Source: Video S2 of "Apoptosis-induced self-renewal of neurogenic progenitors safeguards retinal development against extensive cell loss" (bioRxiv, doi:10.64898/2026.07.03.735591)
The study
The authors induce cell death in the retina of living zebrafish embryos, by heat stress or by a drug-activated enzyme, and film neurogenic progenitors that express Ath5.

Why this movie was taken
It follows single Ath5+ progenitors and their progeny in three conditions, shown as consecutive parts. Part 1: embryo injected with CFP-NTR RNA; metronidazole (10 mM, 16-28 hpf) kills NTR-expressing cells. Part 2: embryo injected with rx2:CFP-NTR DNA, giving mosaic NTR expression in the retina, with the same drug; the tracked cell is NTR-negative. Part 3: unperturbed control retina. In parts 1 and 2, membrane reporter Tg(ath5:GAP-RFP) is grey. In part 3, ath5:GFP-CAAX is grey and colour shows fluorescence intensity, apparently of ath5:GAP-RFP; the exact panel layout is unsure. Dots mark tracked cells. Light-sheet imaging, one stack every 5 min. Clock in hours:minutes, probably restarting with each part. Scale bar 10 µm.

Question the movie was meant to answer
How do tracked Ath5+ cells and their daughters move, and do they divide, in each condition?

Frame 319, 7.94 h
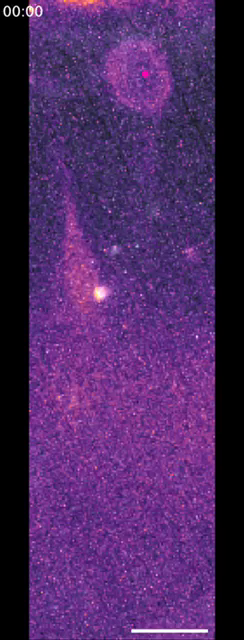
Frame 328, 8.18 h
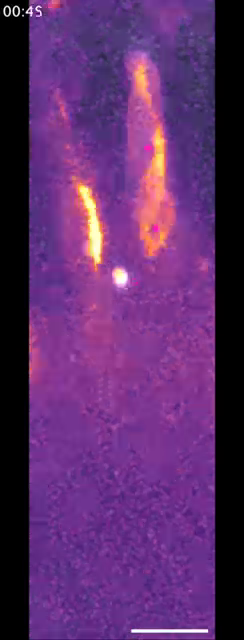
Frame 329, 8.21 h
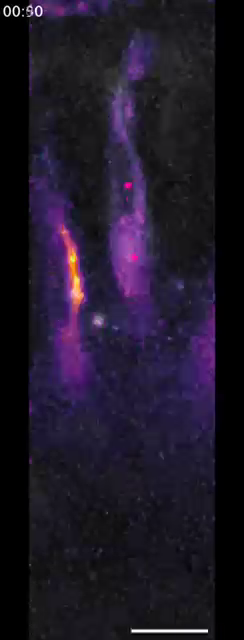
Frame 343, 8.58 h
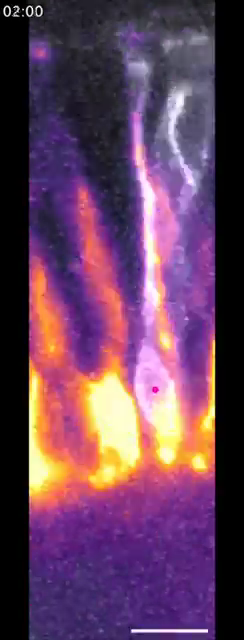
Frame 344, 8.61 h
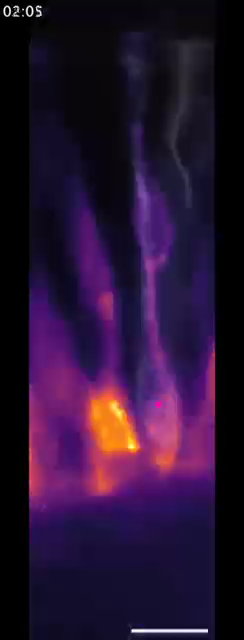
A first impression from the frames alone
The control daughter begins its ascent about four hours before dividing, too early to be purely a premitotic (G2) climb. The control soma leaves its deep position at about 03:00, climbs in steps with a long hover, and divides at 07:20. In part 1 the climb runs from about 05:10 to 07:05. In part 2 the fastest stretch is 04:45-05:35, after a start at about 04:00. Rapid directed apical migration in retinal progenitors is normally confined to G2, which is a short part of the cycle. The first control stage would therefore fall in G1 or S and may use another process: passive displacement as Ath5+ cells fill the basal zone, active bidirectional migration as in photoreceptor precursors, or a slow regulated return. The journey may thus have two mechanically different phases that the word 'ascent' hides. The timing is seen; the cell-cycle phase is inferred.

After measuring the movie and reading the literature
Control daughter cell starts rising well before division
In the only self-renewing lineage filmed in an undamaged fish retina, one daughter cell rose about 12 µm some four hours before dividing, kept that height, paused for an hour and finished the climb later, which is early for a move tied only to the last phase before division, although that phase was not marked and the cause is untested.

The key tests are missing: no cell-cycle reporter was imaged, and no neighbour or motor was perturbed. What follows on phase and cause is inference. What is seen is the time course of one control cell.

That time course is real. Between about 03:00 and 03:25 the soma rises from 48 to 38 µm below the apical edge and gains similar height above the basal edge, at constant tissue thickness. Surrounding tissue moves at most about 2 µm. The GFP outline and apical process carry across the step, though bright neighbours partly hide the soma just beforehand, so its size is uncertain by several µm. The cell hovers for an hour, slips slightly, climbs in stages from 04:40, rounds at about 06:55 and is two cells at about 07:20. It turns about 255 min before division.

The early turn is neither general nor special to the control. Of five returning daughters timed, two turn at least 180 min before division (control and part 2) and three do not: part 1 at 125 min, two heat-stress daughters at about 90 and 80 min. The first reader's contrast between control and part 2 therefore fails, and the first stage is a brisk step, not a slow climb.

Is it too early for G2? Probably. Published persistent apical moves last 5-30 min, and the rapid phase is cited as about 8% of the cycle. A very long G2 is not excluded.

The cause is open. Outside G2, progenitor nuclei are known to move both ways, and part 1 makes a visible 8 µm swing that reverses. Two measurements speak against simple wandering for the control cell. Its gain is kept, as is the part 2 gain (2 of 3 cells in this file), and a random walk at the published diffusion constant reaches 12.3 µm in under 1% of simulated runs. With part 1's larger fluctuations the figure is 15-29%. Ordinary variable movement remains the leading account at about 0.4, with an active non-G2 move at 0.25 and single-cell squeezing or prolonged G2 at 0.15 each.

The paper plots this trajectory (Fig 3K), calls it similar to the others and quantifies only the last 25 min. The plot differs from the movie dots by 6-13 µm at 220-300 min, possibly from residual sample movement. Norden 2009 is the nearest paper opened; left as new is an early apical gain that is kept, in one control cell. A PCNA reporter would decide the phase.

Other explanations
1. Active, directed apical move outside G2, as in bidirectionally migrating precursors. For: gain exceeds simple diffusion and is kept in 2 of 3 cells; neighbours still. Against: no cycle or motor marker; one control cell; 3 of 5 daughters turn late. About 0.25.

2. Prolonged G2 spanning the whole return. For: no reporter excludes it; cycle is 440 min against 296 min in multipotent progenitors. Against: needs more than half the cycle in G2. About 0.15.

3. Passive displacement by cells filling the basal zone. For: bright RFP cells directly beneath; the sister in Fig 3K also rises about 13 µm at 190-240 min; the gain is kept, as a filled space would ensure. Against: local tissue flow at most about 2 µm, thickness unchanged. Squeezing by one cell is not excluded. About 0.15.

4. Dot misplacement or sister swap near 03:00. For: occlusion; the sisters' curves cross at about 180 min in Fig 3K. Against: a GFP+ soma with a continuous apical process on both sides of the step. About 0.05 as a full explanation; it may inflate the step.

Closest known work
Nearest: PMC2791877 (Norden 2009; passages read). Zebrafish retinal nuclei move stochastically in both directions for about 90% of the cycle, with persistent apical moves of 14 ± 8 min in G2. Same: apical motion occurs outside G2. Left as new: a large early apical gain that is kept for over an hour, in one control Ath5+ daughter that divides again (and one treated daughter).

PMC7538155 (Azizi 2020; passages read): speeds spread equally both ways between early G1 and G2; D about 0.1 µm²/min; rapid phase about 8% of the cycle (citing Leung 2011). Differs: population model, no Ath5+ daughters.

PMC7679139 (Nerli 2020; passages read): trajectories of Ath5+ and Ath5- progenitors between divisions; the preceding cycle. Its figure could not be viewed.

PMC8356022 (abstract only): rapid apical nuclear translocations in mouse photoreceptors, so rapid apical motion does not need G2. Different species and state.

Leung 2011 and Rocha-Martins 2023 were not found; known here only through citations.

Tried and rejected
Rigid drift or tissue thickening: rejected. Complete tracker error: unlikely, though GFP unmixing is unreliable under saturated RFP. Sister swap as the source of part 1's swing: not supported, the upper soma visibly rises and returns. A reversible excursion for the control cell: rejected, the gain was kept. A neighbouring rising RFP+ soma as premitotic comparator: dropped, rounding unclear. Dot detection in coloured parts of Video S1 was too noisy; only the grey part 2 was timed.

